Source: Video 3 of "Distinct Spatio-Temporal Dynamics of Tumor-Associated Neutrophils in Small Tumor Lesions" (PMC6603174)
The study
The authors inject MOPC-EGFP mouse oropharyngeal carcinoma cells into the ear dermis of Catchup IVM-red mice, whose neutrophils carry tdTomato, and use intravital two-photon microscopy in anaesthetised animals to follow neutrophils inside the tumor cell mass (intratumoral) and in the collagen-rich tissue within 250 µm of its margin (peritumoral).

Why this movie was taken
It shows an advanced, day 20 tumor, imaged through the intact epidermis of the outer dorsal ear; no drug treatment is stated. Single panel, maximum-intensity projection of a 3D sequence. Green: tumor cells (EGFP). White/grey: second harmonic signal from collagen. Red: neutrophils, which can look orange or yellow over green; the epidermis also gives weak red autofluorescence. Rainbow-coloured tails, where drawn, are neutrophil tracks, with colour giving time. Axes are in µm; the field is roughly 580 µm across. The printed clock (h:min:s) runs from 0:00:00 to 0:26:21 over 30 frames, about 55 s apart.

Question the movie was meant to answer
How do neutrophils in an advanced tumor behave over about 26 minutes, in terms of position and movement, and does this depend on where they are?

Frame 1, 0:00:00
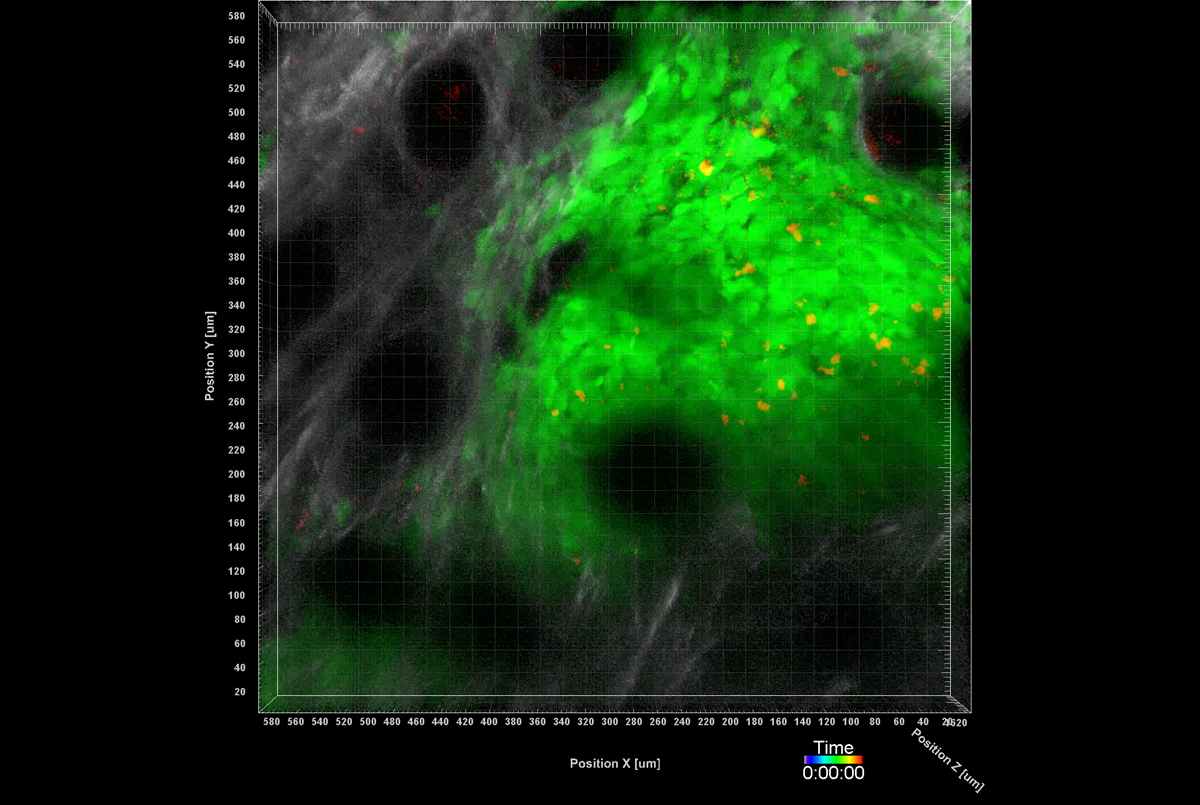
By day 20 the oropharyngeal carcinoma has grown into a dense, nearly continuous mass of EGFP-positive cells in the ear dermis. Collagen bundles, seen by second harmonic signal, run along its flank and mostly stop where the tumor cells are packed, so the tumor has probably displaced or remodelled the matrix there. The rounded gaps in both compartments are probably hair follicles with their glands, and the faint red speckle inside some of them is better read as autofluorescence than as neutrophils.

Neutrophils reach such tissue from blood vessels, which are not labelled here. In infected mouse footpad they crawl by amoeboid movement at about 8 µm per minute (PMC2645696), steered by chemoattractants and integrins, and in other inflamed tissues they may gather into swarms. The recording asks whether they still patrol in an advanced tumor, and whether tumor and surrounding collagen impose different behavior.

At this moment the tdTomato-positive neutrophils lie overwhelmingly within the tumor outline, as roughly 30 clear compact or slightly irregular bodies about 10 µm across, single or in small groups, with some fainter specks and no large swarm. Only a few small signals lie in the collagen. The neutrophils have therefore already infiltrated, although a projection cannot prove each one's depth. One frame cannot show whether they are migrating or retained.

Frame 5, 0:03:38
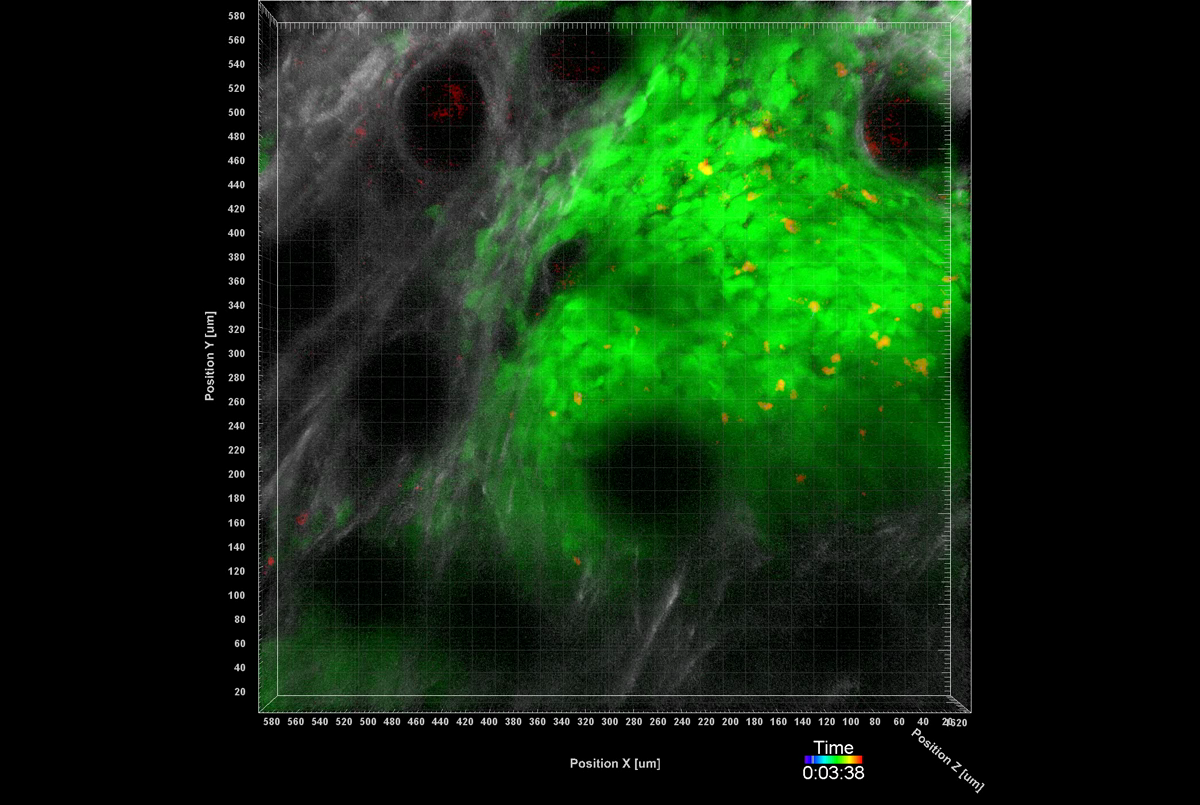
Most intratumoral neutrophils are holding their positions. In nearly four minutes the majority shift by less than a cell diameter, and the brightest cells and small groups keep the same tumor-cell neighbors. Neutrophils crawling steadily at several µm per minute, as in other inflamed skin, would have covered 15-30 µm or more. Some are still active: one in the dense tumor moves roughly 10 µm, and a few change outline in place, which suggests living cells with working actin rather than debris. Adhesion to tumor cells, tight packing, or a lack of a directional chemoattractant gradient could each explain the arrest; this movie cannot separate them.

In the collagen far from the tumor mass, one neutrophil changes from a thin streak to a compact body with little net travel, and another appears at the field's edge by 0:03:38. It probably crawled in from outside the field, or rose into the imaged depth. That hints at greater peritumoral motility, but two cells are too few to establish it.

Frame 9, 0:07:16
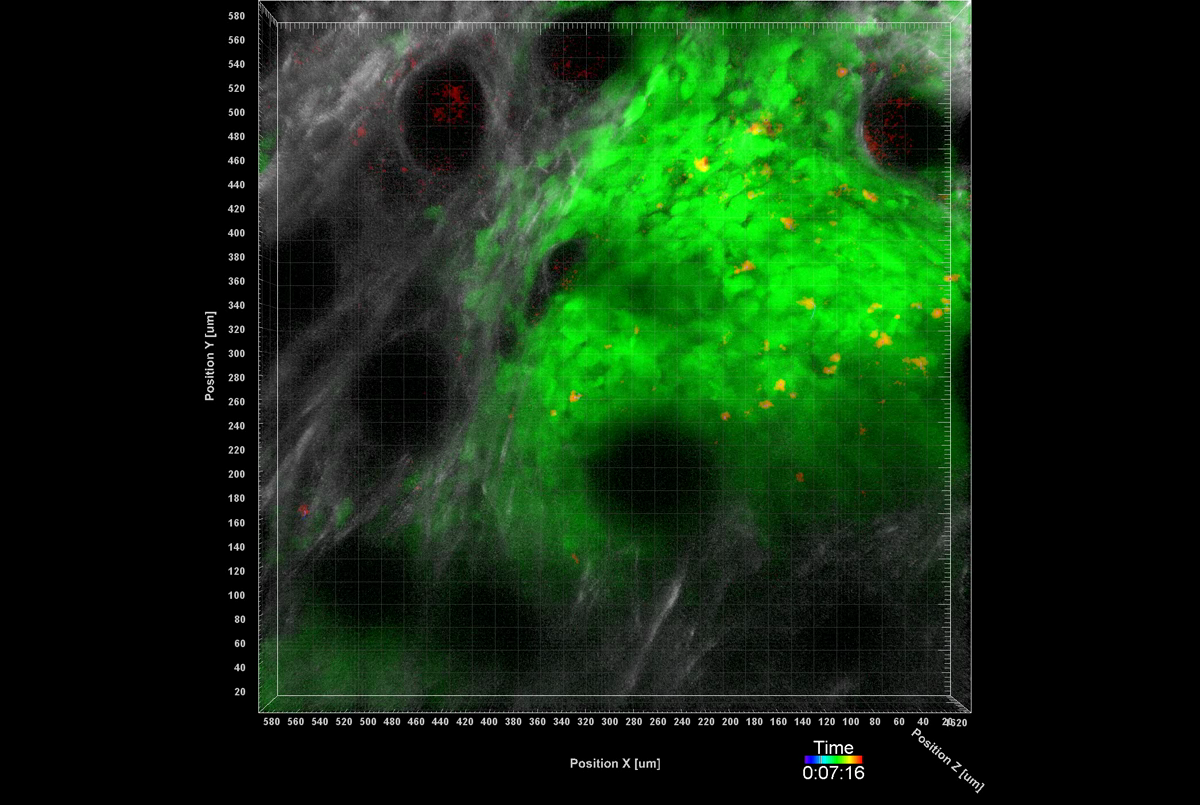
The intratumoral neutrophils stay arrested: nearly all shift less than 5 µm in over three and a half minutes, some of it shared tissue drift. The neutrophil that moved early in the dense tumor now slows, advancing only about 6 µm, and comes up against a fainter tdTomato-positive body that has lain beside it since the start. By 0:07:16 the two form one broad outline, so the breadth is probably contact between two neutrophils, not one cell spreading, although a process reaching across cannot be excluded. A neighbor nearer the upper tumor does extend a process around 0:06:22, then rounds up again without leaving. Such extension and retraction probably reflects actin-driven protrusion that fails to become sustained traction, so these cells look alive and motile-competent.

In the collagen, the neutrophil at the field's edge is gone within about a minute of 0:03:38. Another brief visitor appears at the tumor-collagen margin beside a dark gap: small, elongated tdTomato signals lie along its rim at 0:05:27 only. Both crossed the imaged volume quickly, by crawling or perhaps within unlabelled vessels. The other collagen neutrophil advances roughly 9 µm, no faster than the most active intratumoral cells so far, so a peritumoral speed advantage remains unproven.

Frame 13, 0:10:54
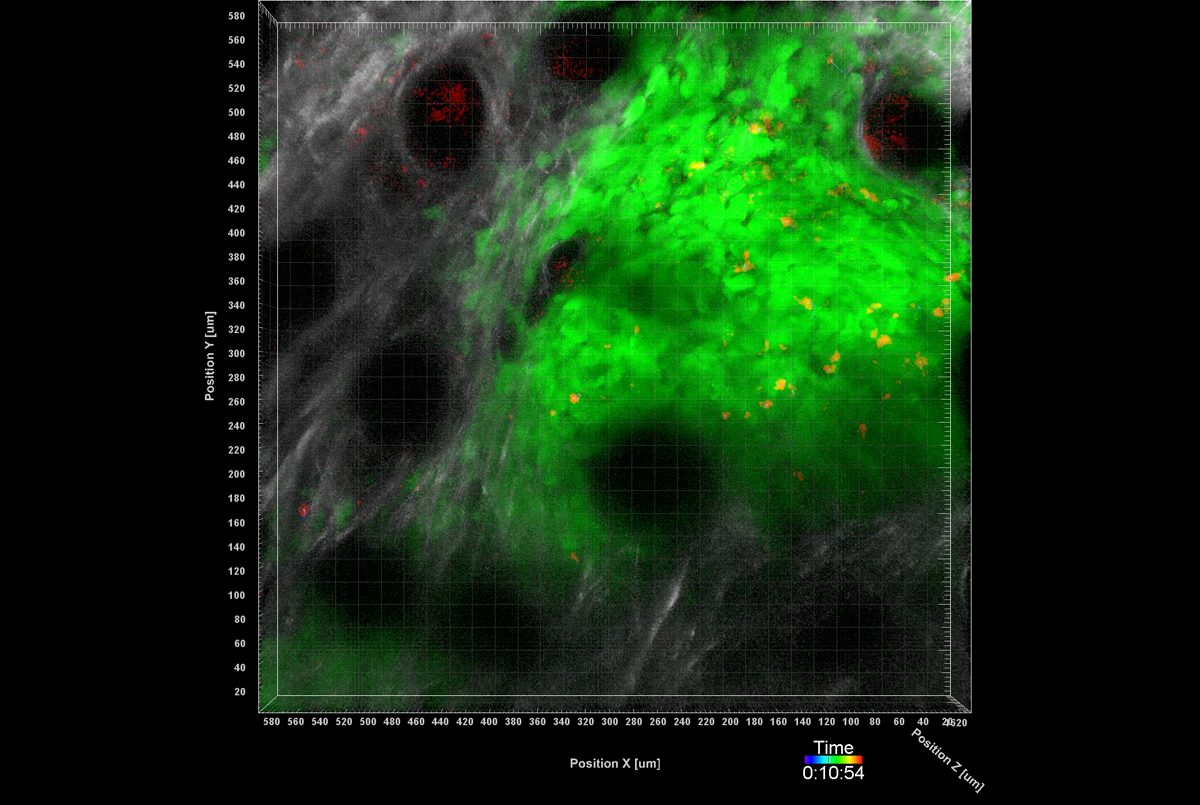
The intratumoral neutrophils remain mostly confined, but one near the upper tumor, beside a follicle, breaks its arrest abruptly. It holds its site until 0:07:16, stretches out at 0:08:11, and by 0:09:05 its body lies about 11 µm away, a burst near 6 µm per minute that approaches the speed of neutrophils crawling in infected tissue (PMC2645696). It then nearly stops, about 13 µm from its start, and becomes smaller. The tumor therefore does not impose a uniform block; confinement and fast crawling can alternate in one cell.

Elsewhere activity goes into changing shape. In the dense tumor, one neutrophil or tight pair pushes a process out between tumor cells by 0:09:05. In the next frame its end is a rounded bulb about 9 µm from the main body, with little signal between, and it stays there to 0:10:54. This may be a process with a thin neck, or a second neutrophil emerging from behind the first; the main body barely moves either way. The bright neutrophil higher in the mass flattens and shrinks in place, by changing shape or partly leaving the imaged depth.

The tracked collagen neutrophil, meanwhile, stays essentially in place, so these minutes give no support for faster peritumoral movement.

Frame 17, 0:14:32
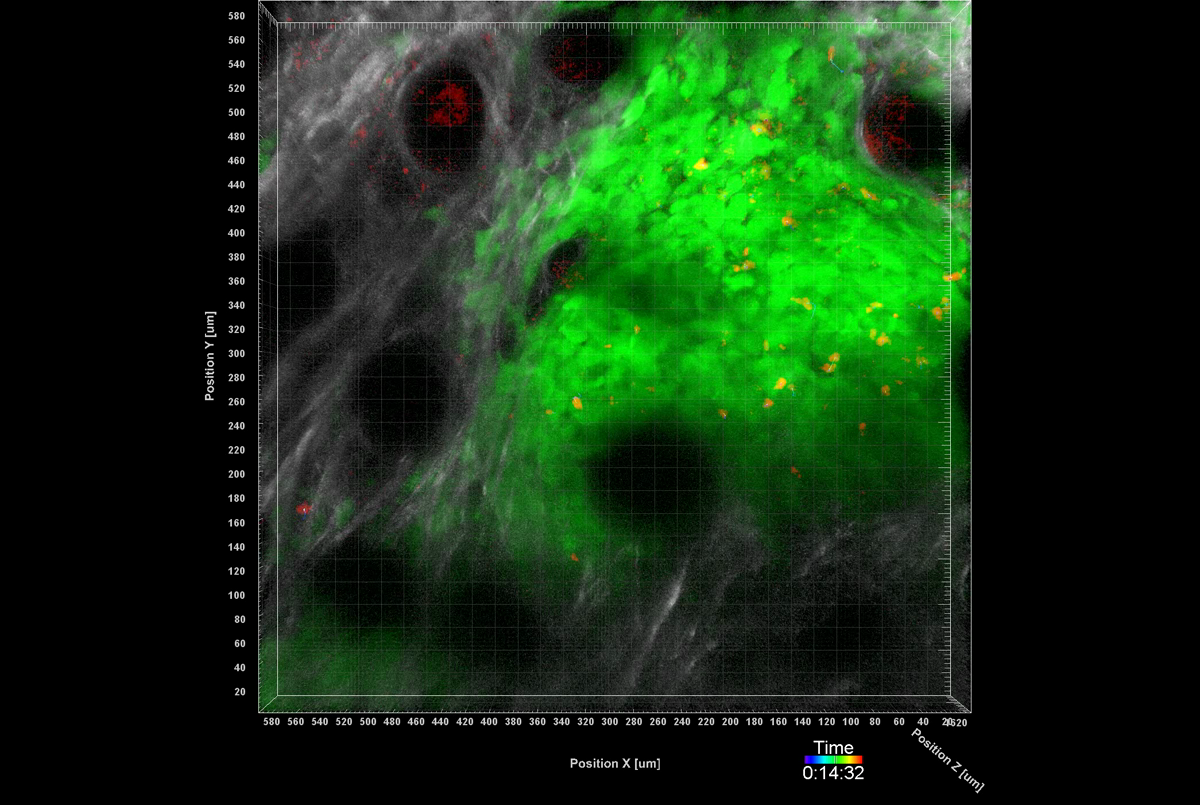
The arrested neutrophils keep remodelling their shape without leaving their sites. The bright cell high in the mass, flattened until about 0:12:43, thickens again into a compact body by 0:14:32, so its earlier flattening was probably at least partly a reversible shape change. A neutrophil in the lower tumor lengthens in place, its center shifting only about 5 µm. Another in the lower tumor, earlier only a faint fleck, grows into a full-sized body while edging about 5 µm toward the upper tumor; it is probably creeping up into the imaged depth. Even the traveler beside the follicle slows to roughly 5-6 µm in 3.6 minutes and stretches into an elongated form, suggesting intermittent crawling with pauses and turns.

At the tumor-collagen margin, an elongated tdTomato-positive body about 10 µm long appears beside the dark gap at 0:11:49 and is gone in the next frame. It lies within about 10 µm of the brief signals seen there at 0:05:27. Repeated passage along one path suggests an unlabelled vessel in which neutrophils roll or briefly stick, since cells carried at full flow would be too fast to form a clear body. A quick pass through the imaged depth by crawling cells is possible. The tracked collagen neutrophil still stays put, so being in collagen does not by itself ensure movement.

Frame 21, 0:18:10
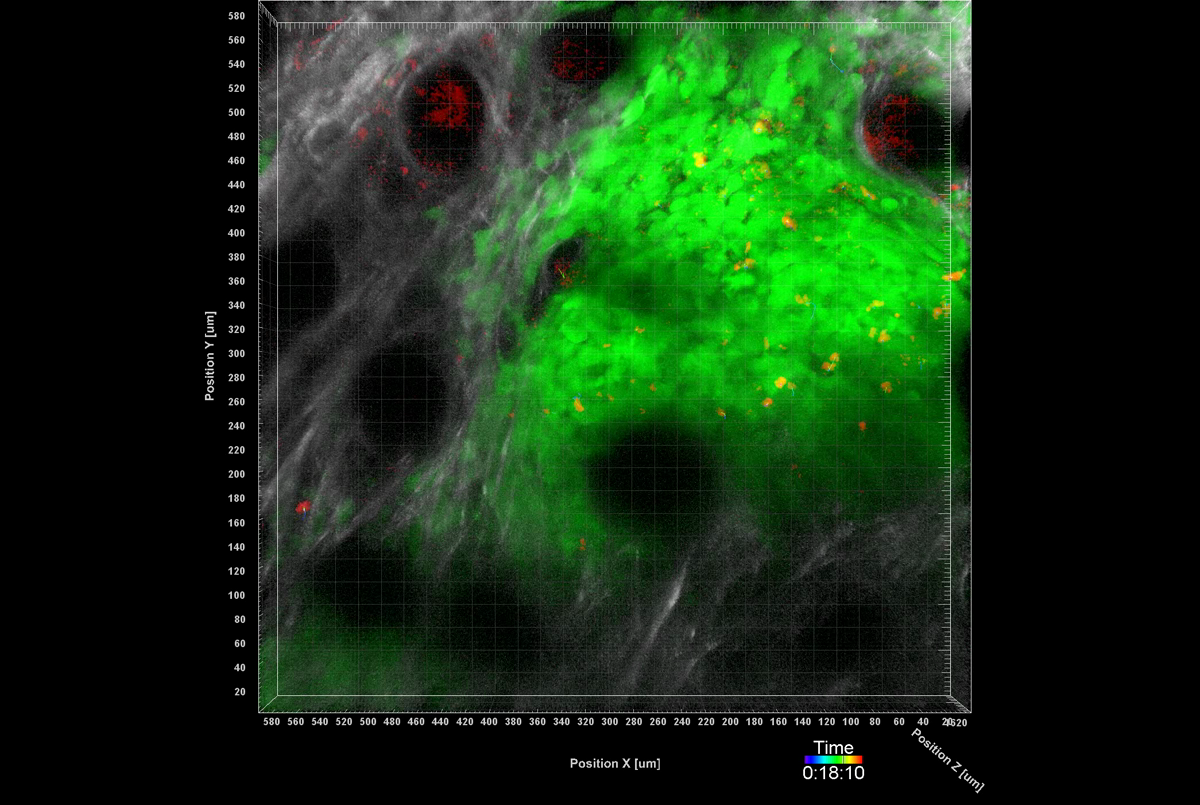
The intratumoral neutrophils remain largely arrested, but one near the lower tumor margin, where tumor cells thin out into collagen, has begun to crawl. After holding still until about 0:15:27, it advances roughly 12 µm toward the tumor interior by 0:18:10, narrowing and dimming as it goes. That pause followed by a move fits intermittent amoeboid migration, and looser packing at the margin might make it easier. One cell cannot show that location is the cause, because the tracked collagen neutrophil again stays in place.

At the tumor-collagen margin, a small tdTomato body with a thin line of signal behind it lies along the rim of the dark gap at 0:15:27 only. This third single-frame visit to one short stretch strengthens the case for an unlabelled vessel there, with neutrophils that slow for seconds and move on.

Within the dense mass, the bright upper cell reshapes again and an elongated neutrophil draws in to a more compact body, neither leaving its site. The traveler beside the follicle shrinks to a small spot with little lateral displacement, so it is probably leaving the imaged depth. The short track drawn inside the dark gap overlies diffuse, flickering speckle, not a distinct cell body, so it is weak evidence of neutrophil movement.

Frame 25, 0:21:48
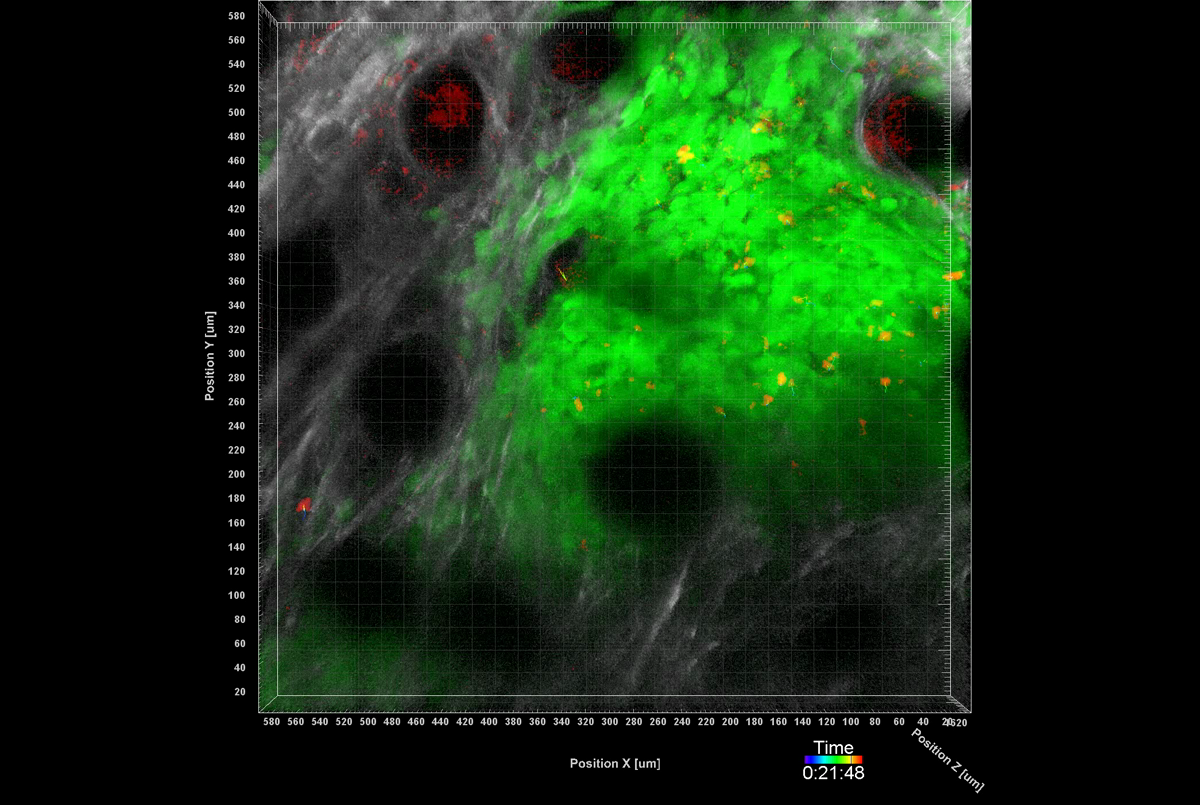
The longest-confined bright neutrophil, high in the dense tumor, now takes a real step, so its arrest was a pause and not a permanent loss of motility. It extends a process to one side by 0:19:05, stretches along that axis by 0:19:59, and has drawn its body forward by 0:20:54, ending as a compact, irregular cell about 10-12 µm from where it began. Nearby neutrophils share only a few µm of drift. Front extension followed by rear retraction fits amoeboid crawling, probably actin protrusion at the front and myosin-driven contraction behind. At roughly 4 µm per minute while moving, dense packing does not prevent travel, though the cell slows again by 0:21:48.

Most other intratumoral neutrophils stay put, some lengthening in place, and the recent crawler at the lower margin pauses. The traveler beside the follicle is no longer visible, consistent with leaving the imaged depth. The tracked collagen neutrophil broadens without traveling, so location alone still does not predict movement.

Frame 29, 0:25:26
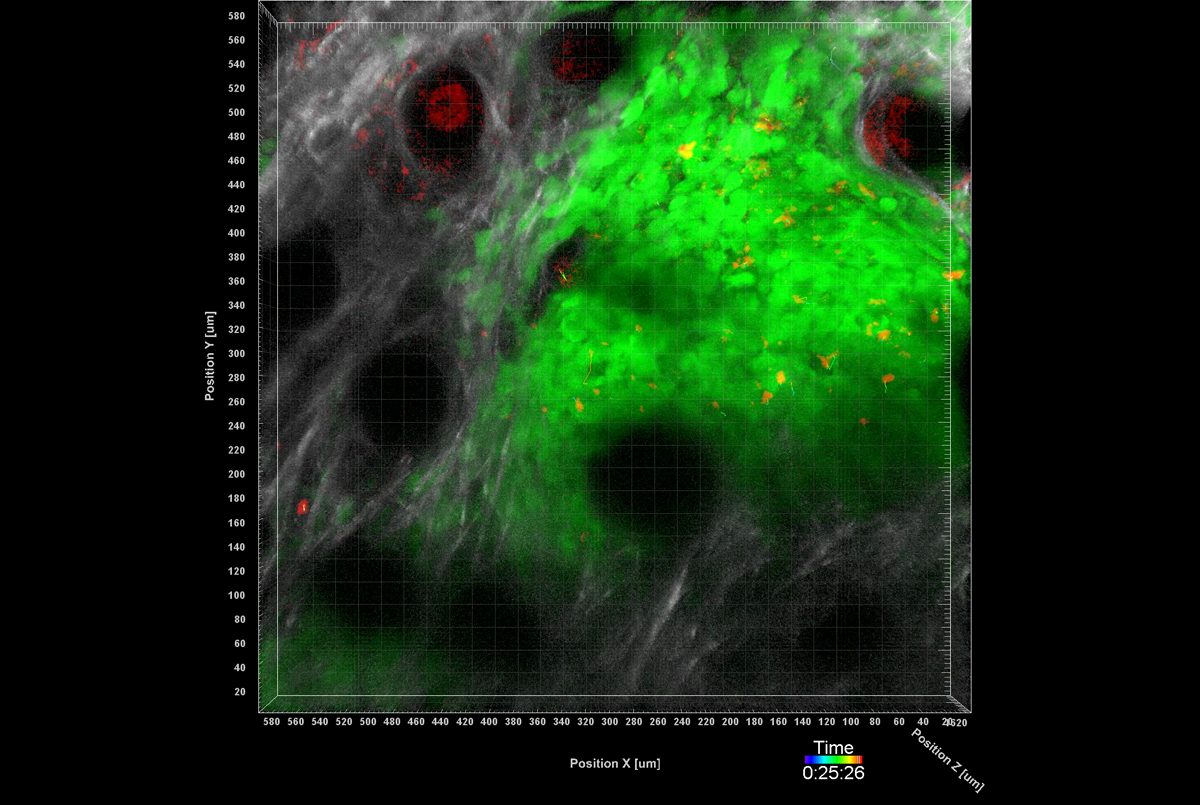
The fastest neutrophil of the recording now crawls through the tumor lobe nearer the collagen flank. It was only a faint spot at 0:21:48, is a distinct body 8-10 µm across at 0:22:43, elongates by 0:23:37 about 11 µm farther on, and continues through 0:24:32, drawing a track of about 25 µm by 0:25:26. It covers 10-12 µm in its fastest minute and averages about 9 µm per minute, similar to neutrophils in infected footpad (PMC2645696). It probably entered the imaged depth already migrating. Tumor tissue can therefore be crossed at normal speed, which argues that crowding alone does not hold the others; their adhesion, local guidance or activation state may differ. It shrinks as it advances, perhaps leaving the imaged depth.

Most other intratumoral neutrophils stay arrested and reshape. The bright neutrophil that crawled in the dense upper tumor now shifts only a few µm, so its step was followed by another pause. Deeper in the mass, a neutrophil or tight pair spreads diverging processes while its base barely moves. In the lower tumor, one elongated neutrophil becomes small and compact, while the one that grew into view earlier keeps edging toward the upper tumor and broadens into a wedge.

The tracked collagen neutrophil becomes compact without leaving its site, so the movie shows no peritumoral motility advantage, though with almost no peritumoral cells to compare.

